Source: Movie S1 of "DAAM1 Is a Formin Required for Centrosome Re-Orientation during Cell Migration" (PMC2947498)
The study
The authors examine where DAAM1, an actin-nucleating formin acting downstream of Wnt/Dishevelled signalling, is found in cultured mammalian cells, and test its role in cell polarity and migration by siRNA knockdown and by overexpression.

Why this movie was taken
It is the control of a pair. COS-7 cells were transfected with an unrelated control siRNA; Movie S2 shows cells given DAAM1 siRNA (si2318). Two days after transfection the monolayer was scraped with a pipette tip and filmed by phase contrast with a 10x lens, one image every 15 min over 12 h (48 frames). There is no fluorescent marker. The nuclei of six cells were tracked in ImageJ; each coloured line is the path of one cell. Single panel; no clock or scale bar is visible in the frames supplied.

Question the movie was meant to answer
How do control cells at a scratch edge move over time, and what paths do individual cells take, for comparison with DAAM1 siRNA cells?

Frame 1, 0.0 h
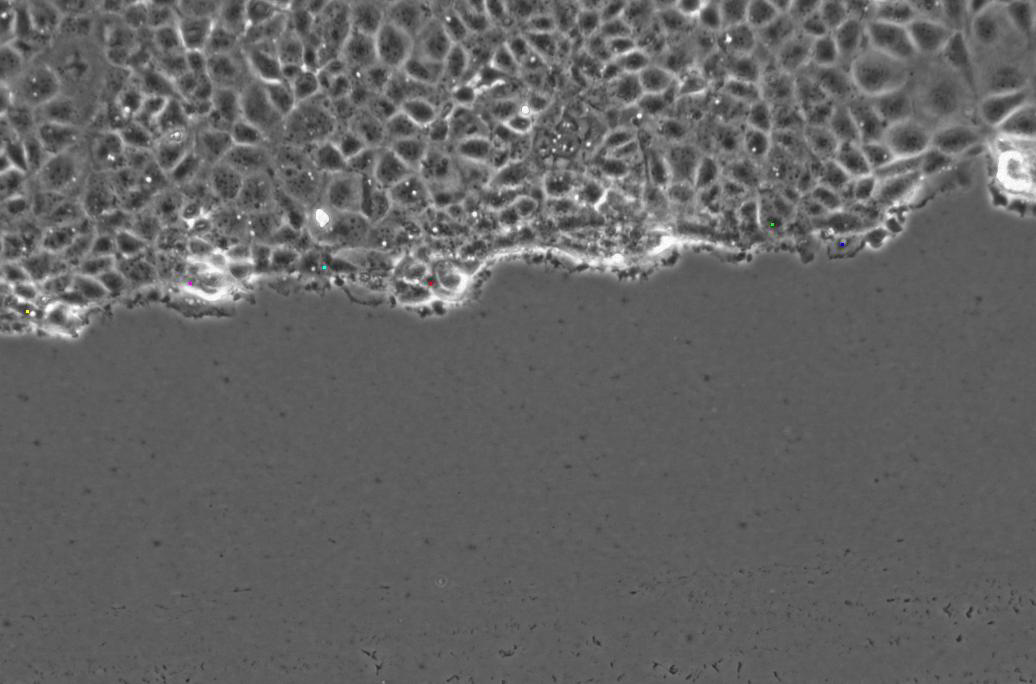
This is a confluent sheet of COS-7 cells, a monkey kidney line, with a strip scraped away so that the cells along one margin have lost their neighbours and face bare substrate. In other scratch assays, free edge drives such cells to polarise: Rac and Arp2/3 push out a branched-actin lamellipodium, new adhesions grip the substrate, actomyosin pulls the body and nucleus forward, and cell-cell contacts pass direction to the rows behind. Formins such as DAAM1 build unbranched actin filaments and could support protrusion, adhesion or polarity. These cells received control siRNA, so DAAM1 should be intact and their behaviour sets the baseline for the knockdown.

At this moment the sheet is wounded but has not advanced. Cells behind the margin are tightly packed and polygonal, with larger, flatter cells toward one end. Many edge cells are bunched up, and their bright phase halos indicate thick, rounded or folded bodies, probably from scraping and recoil. A narrow, scalloped dark fringe borders much of the edge; it could be early ruffling or torn membrane, and one frame cannot decide. No broad, flat lamellipodia are evident. The six tracked nuclei, at or just behind the margin, are still single points, so no direction or speed can be read yet.

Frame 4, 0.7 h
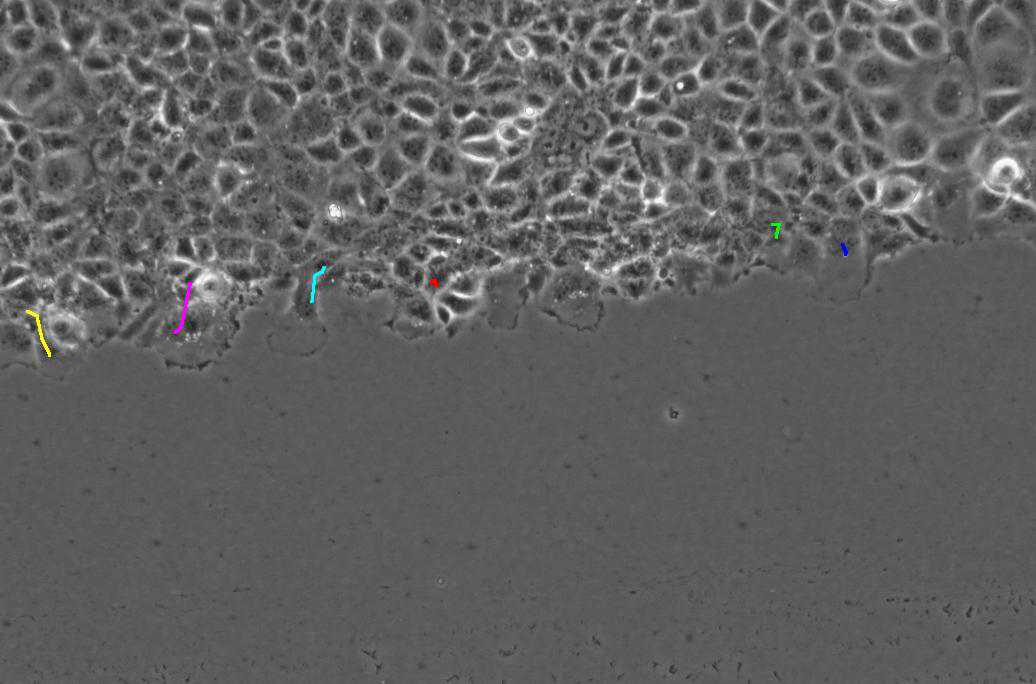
The edge cells are unfolding, re-adhering and polarising into the gap, with protrusion outpacing body movement. The brightest part of the thick rim shrinks by nearly half in the first 15 min and is mostly gone by 0.7 h, so the bunched margin is flattening onto the substrate, last along its central stretch. Thin, fan-shaped lamellipodia emerge cell by cell from the first 15 min onward, and by 0.7 h several separate fans with dark rims extend over bare substrate. Rac-driven, Arp2/3-branched actin is the likely engine; the dark rims suggest ruffling, so part of the earlier fringe may have been ruffles too.

Nuclei respond unevenly. The three tracked cells toward the denser end advance into the gap, one narrowing behind its fan as its nucleus follows. Another makes its largest step in the first 15 min, which may partly be unfolding rather than crawling. Near the larger, flatter cells, one cell spreads a broad lamella while its nucleus barely moves, and the tracked cell in the tight central cluster hardly shifts. Rows behind remain packed, so coordinated sheet advance is not yet evident.

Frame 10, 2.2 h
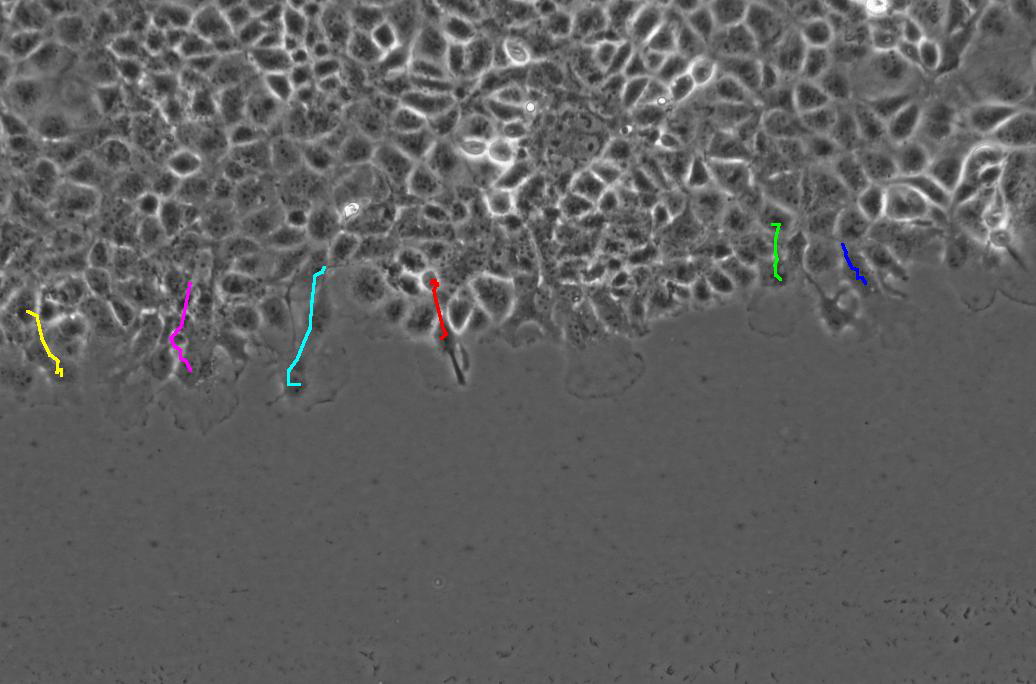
The edge cells are now turning protrusion into translocation, but each on its own schedule. The cell that had narrowed behind its fan keeps crawling, its nucleus moving up near the front while a thin tail still reaches back toward the sheet. This suggests that traction at the front, probably helped by actomyosin pulling on the body, outpaces release of rear adhesions or cell contacts. Its last step turns sideways.

The cell in the tight central cluster stays put until about 1.2 h. A narrow process then pushes out between its bulky neighbours, and the nucleus jumps forward between 1.5 and 1.8 h before slowing. Neighbours probably held it back until its front gripped the substrate; its late start shows that its earlier stillness was a delay, not an inability to move.

The two cells near the flatter end also now advance, while the other two early movers slow. Their nuclei all progress gapward despite turns, and the margin follows unevenly behind fans that spread and retract.

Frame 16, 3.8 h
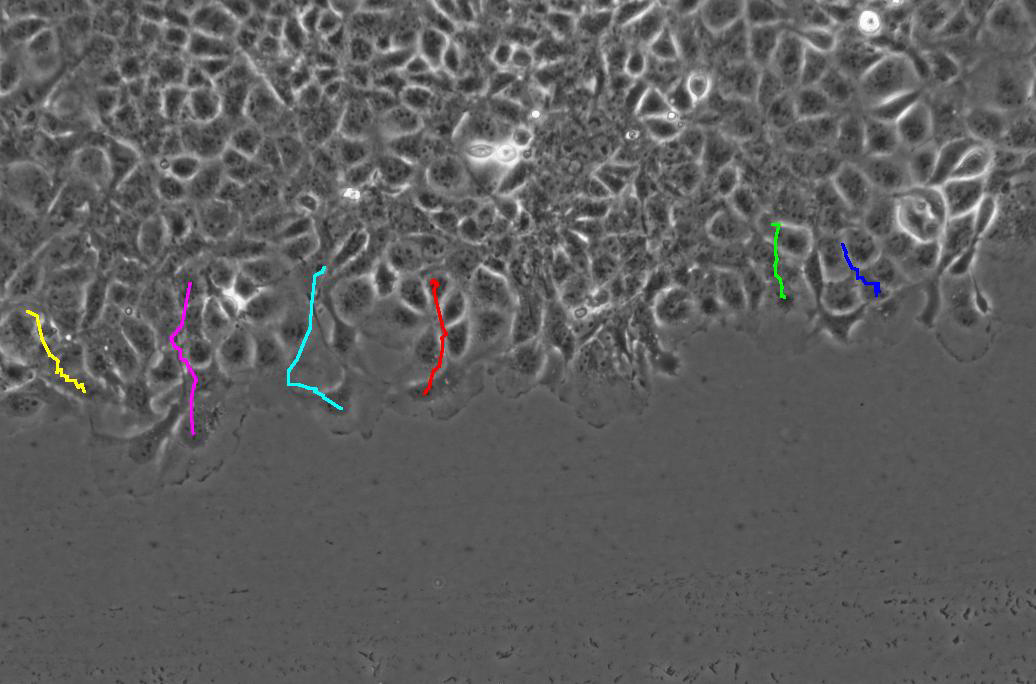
The edge is shifting from scattered pioneers toward a more continuous advance, as cells just behind move up into the spaces between leaders. The cell from the tight cluster replaces its narrow process with a broad lamella by 2.5 h. A spear-like protrusion has probably gained enough adhesion to spread, and the nucleus keeps advancing, pausing briefly near 3 h, while neighbours elongate alongside it. Contact-mediated pulling or simply freed space could explain their following.

The early crawler with the long tail turns along the margin instead of outward. It creeps, curves into a crescent and then steps forward at 3.5–3.8 h, so its new front now lies sideways and slightly gapward. One early mover that had slowed resumes a steady, nearly straight run behind its lamella; the other drifts obliquely.

Between the two groups, an untracked cell keeps a broad, very thin fan and pushes it farther out until about 3 h; the fan then holds its ground as its smooth rim turns angular. Spiky processes push out beside it, so stable and short-lived fronts coexist. Near the flatter end, both tracked nuclei slow markedly, so the margin advances unevenly.

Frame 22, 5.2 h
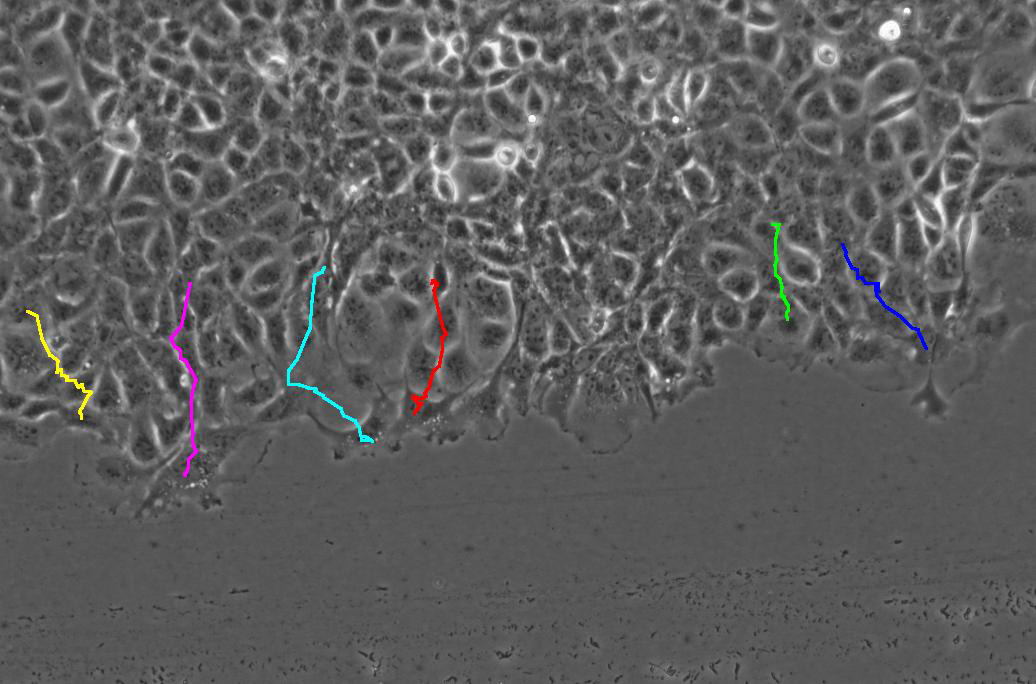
The leading cells' bodies are catching up with their fronts, while protrusion becomes less stable. Near the denser end, the foremost nucleus keeps moving outward as its broad lamella shrinks to a ragged, spiky margin. Membrane is probably ruffling back where new adhesions fail to hold. The former tight-cluster cell shows the same change: its nucleus shifts sideways and hesitates from about 4.5 to 5.0 h, then edges forward.

The crescent-shaped crawler continues obliquely, bringing its nucleus closer to that cell. Behind them, flat cells form a rounded, coherent group bordered by thin, curved cells. Strong mutual adhesion or tension along the border could explain this shape, and may steer the two leaders along its front.

Directions remain adjustable: the obliquely drifting cell turns outward at about 4.5 h. Near the flatter end, one stalled nucleus accelerates. From about 4.0 h a spear-like process extends ahead of it; its stalk begins apart from this nucleus, so it probably belongs to a neighbour that the nucleus then approaches. The nearby tracked nucleus still creeps. Slowing there was therefore a pause for at least one cell.

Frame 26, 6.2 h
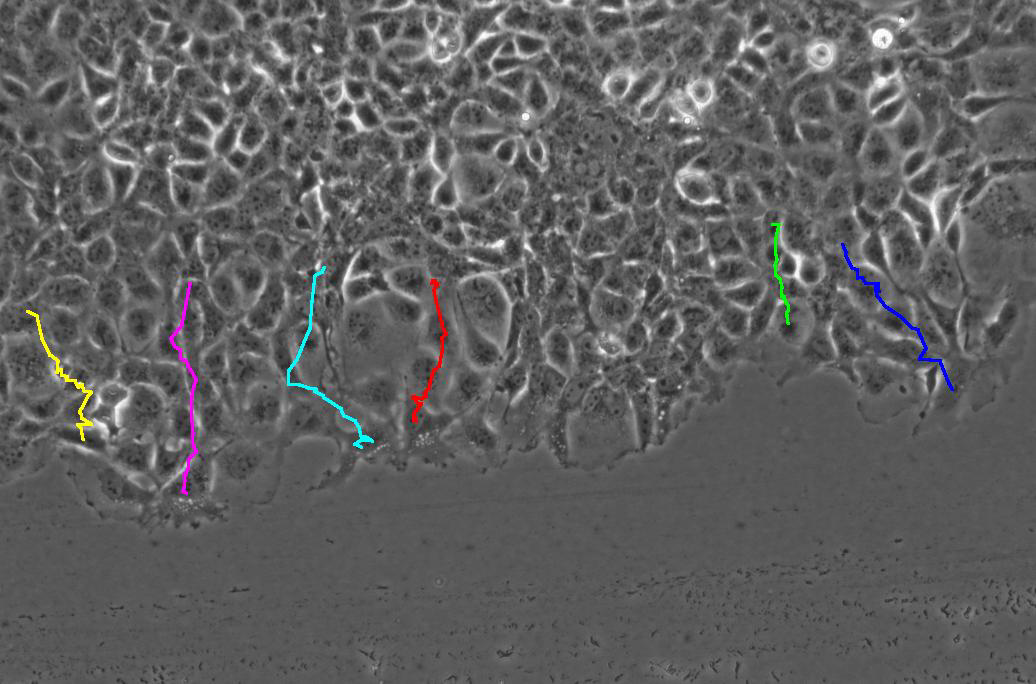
The advance is becoming a matter of redirection and filling in, while most tracked nuclei slow. The crescent-shaped crawler stops its sideways run and its nucleus drifts back slightly. By 5.8 h a new process points outward and back along the margin, so the cell has probably shifted its actin-driven front; crowding by the leader ahead could have prompted this. That neighbour and the foremost cell only creep outward.

Near the flatter end, one nucleus keeps gaining outward ground but zigzags: it briefly reverses its sideways drift, sidesteps at 5.8 h, then makes the quickest outward steps. The spear-like process thins as broader lamellae spread around it, so it may have been a temporary foothold or simply a failed protrusion. The nearby tracked nucleus barely moves.

Between leaders, untracked edge cells spread broad lamellae. Within the rounded group a central cell flattens further, and bright clefts open among cells at its rear and deeper in the sheet. Outward pulling could strain these contacts, but local contraction or cell rounding would look similar.

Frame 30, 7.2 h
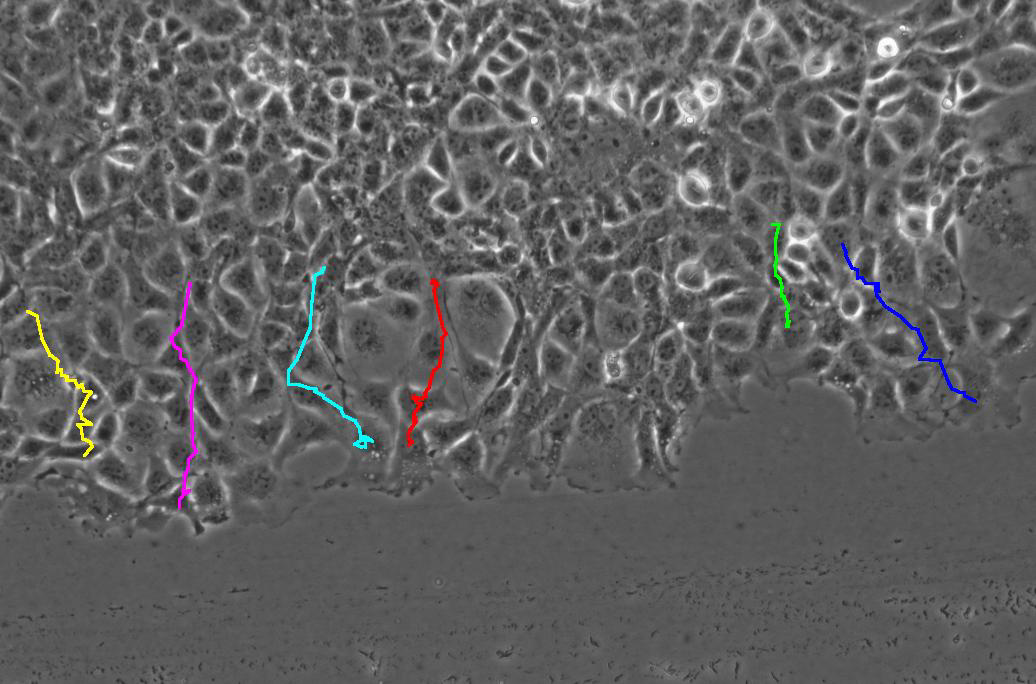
The edge is consolidating: neighbouring lamellae fill in between leaders while most tracked nuclei creep or stop. The crescent-shaped crawler makes no net progress, yet a broad, thin lamella spreads across the hollow beside it, so substrate is being covered without its nucleus advancing. The former tight-cluster cell gains most outward ground, moving until about 6.8 h and then slowing as its front broadens alongside those of its neighbours.

The foremost cell's region turns thick and bright by 7.0 h, as its nucleus edges outward, then partly flattens with a ragged front. Local contraction and respreading could explain this, though a neighbour rounding up is possible. The bright cleft beside the obliquely drifting cell closes, so that separation was transient.

Near the flatter end, the faster cell now drifts mainly along the margin, and the former spear is lost among broad lamellae. The other nucleus stays almost still behind a slowly spreading front, while rounded cells appear behind the margin, either entering mitosis or detaching.

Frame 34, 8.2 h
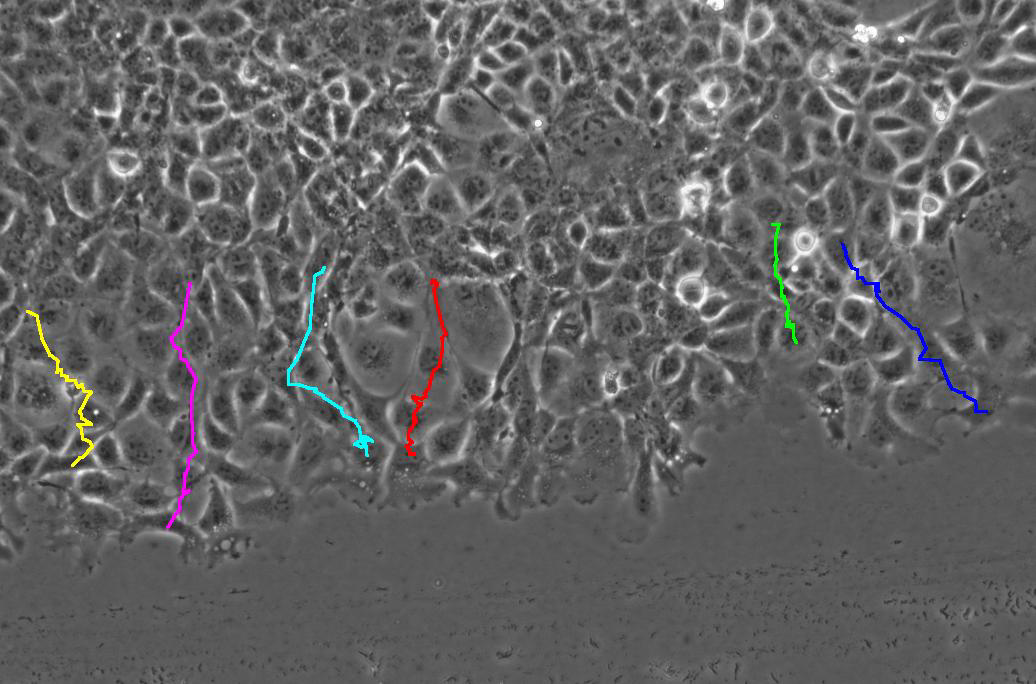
The edge is still inching outward, though individual fronts spread and collapse as nuclei creep. The foremost cell's thick, ragged front pushes out, and its nucleus takes its largest step after 8.0 h; the obliquely drifting cell also moves late, outward and sideways. The crescent-shaped crawler and former tight-cluster cell barely progress. Between leaders, a smooth, broad lamella becomes scalloped by 8.2 h while an adjoining cell extends a fan-tipped process, so protrusion is probably being redistributed as adhesions fail and re-form.

In the bay near the flatter end, lamellae spread forward and the stalled nucleus starts moving after 7.7 h, so it too had only paused. The faster cell edges outward first and steps sideways only after 8.0 h.

Rounded cells meet different fates. One flattens again among its neighbours; another becomes spherical, tethered by a fine strand with a bright bead; a third stays round in place; one deep in the sheet breaks into bright lobes, suggesting apoptotic blebbing rather than division.

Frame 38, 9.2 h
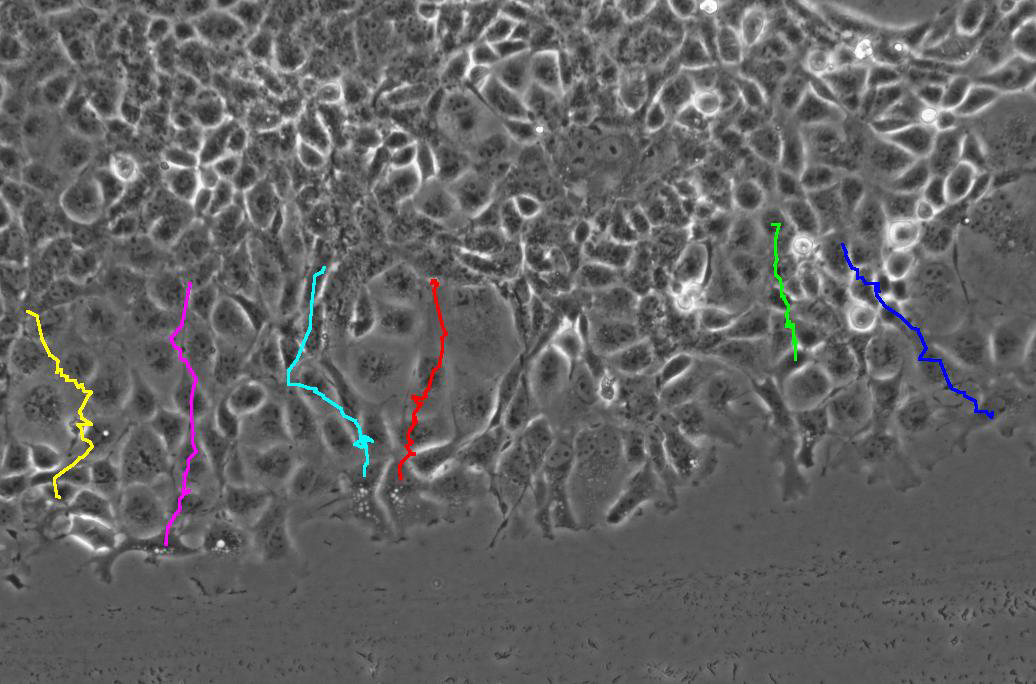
The leaders resume outward travel, at least briefly, while their fronts narrow into spikes. The crescent-shaped crawler and the former tight-cluster cell, both nearly stopped before, now advance side by side. Their stall was therefore a pause, though whether they pull on each other is unclear. The obliquely drifting cell slides along the margin until 8.8 h, then turns outward, and the foremost cell creeps behind a dark front stretched between anchored points, which suggests contractile tension.

Between leaders, the fan-tipped process loses its fan and shortens into a thick oblique body, so its foothold probably failed. In the bay, an untracked cell pushes a dark, narrow process over bare substrate from about 8.8 h; the formerly stalled nucleus steps forward mainly at 8.8–9.0 h, while the faster cell nearly stops.

Behind the foremost cell, a large, flat cell enters mitosis without rounding: its nuclear outline is lost at 9.0 h and its chromosomes gather into an irregular dark bar by 9.2 h. The lobed cell deep in the sheet disperses, supporting apoptosis. The tethered sphere stays round and sheds beads, which suits death better than mitosis. A second round cell abruptly becomes lobed at 9.2 h; division and blebbing both remain possible.

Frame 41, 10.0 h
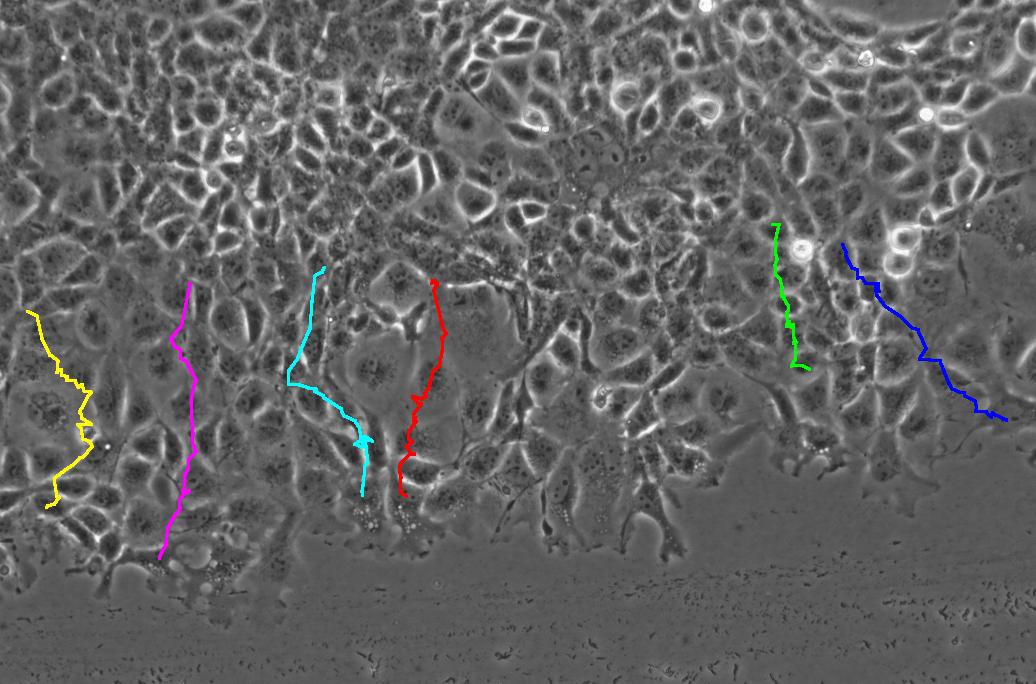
The leaders keep gaining ground by crawling, while cells near the flatter end turn along the margin. The crescent-shaped crawler and former tight-cluster cell move outward together, so their revival lasts beyond a brief burst. The foremost nucleus pauses, then advances after 9.5 h as a neighbour spreads a thin, ragged lamella beside it. The obliquely drifting cell slips mainly sideways.

Just behind the foremost cell, the flat mitotic cell completes division: its chromosomes part into separate dark masses at 9.5 h, bright furrows cut it at 9.8 h, and by 10.0 h at least two, possibly three, flat daughters lie in its place. Division thus adds cells close to the advancing edge.

Between leaders, the shortened oblique body swings outward and by 10.0 h plants a broad, forked foot, so the lost foothold was followed by renewed protrusion. In the bay, the narrow process instead shortens and blunts into ruffles, probably because its adhesions failed. The formerly stalled nucleus turns sideways after 9.5 h, in the same direction as the faster cell; crowding ahead or pulling by neighbours could explain this.

The bright lobed cell behind the margin is gone by 9.5 h, leaving only low cells, so respreading, division or collapse all remain possible. Another rounded cell near the bay flattens, so rounding there was reversible.

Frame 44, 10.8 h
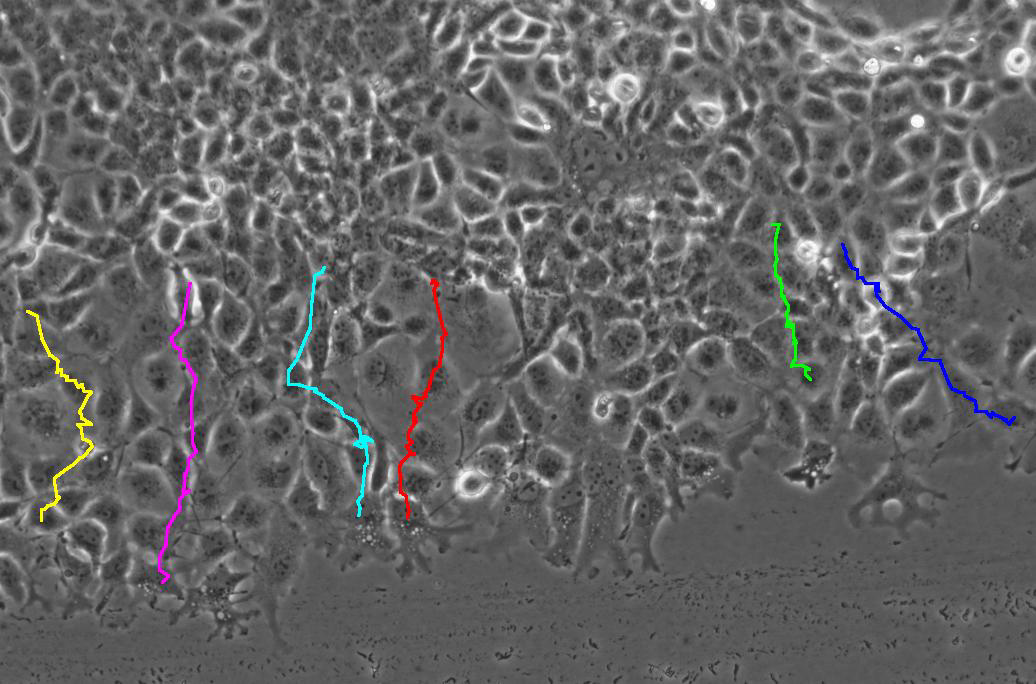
The leaders keep crawling outward, though the membrane ahead of them remains patchily anchored. The crescent-shaped crawler and former tight-cluster cell advance at similar rates, so their paired run continues. The foremost nucleus moves outward until about 10.2 h, then zigzags with smaller outward gains as the front beside it breaks into spikes, while the obliquely drifting cell turns outward only after 10.5 h.

The forked foot narrows to a spike by 10.2 h and is replaced by a broader front by 10.5 h, suggesting it lost its lateral adhesions, then spread again. In the bay, the blunted process draws back behind its neighbour, and that granule-bearing neighbour contracts into a compact, ragged body. Farther along, another edge cell stretches an angular, concave-edged lamella, probably under tension between adhesions. The formerly stalled nucleus turns outward again, so its sideways move was brief; the faster cell jitters with little net gain.

Just behind the former tight-cluster cell, a neighbour becomes bright and spindle-shaped by 10.5 h and round by 10.8 h. Mitotic entry is plausible, but detachment would look similar.

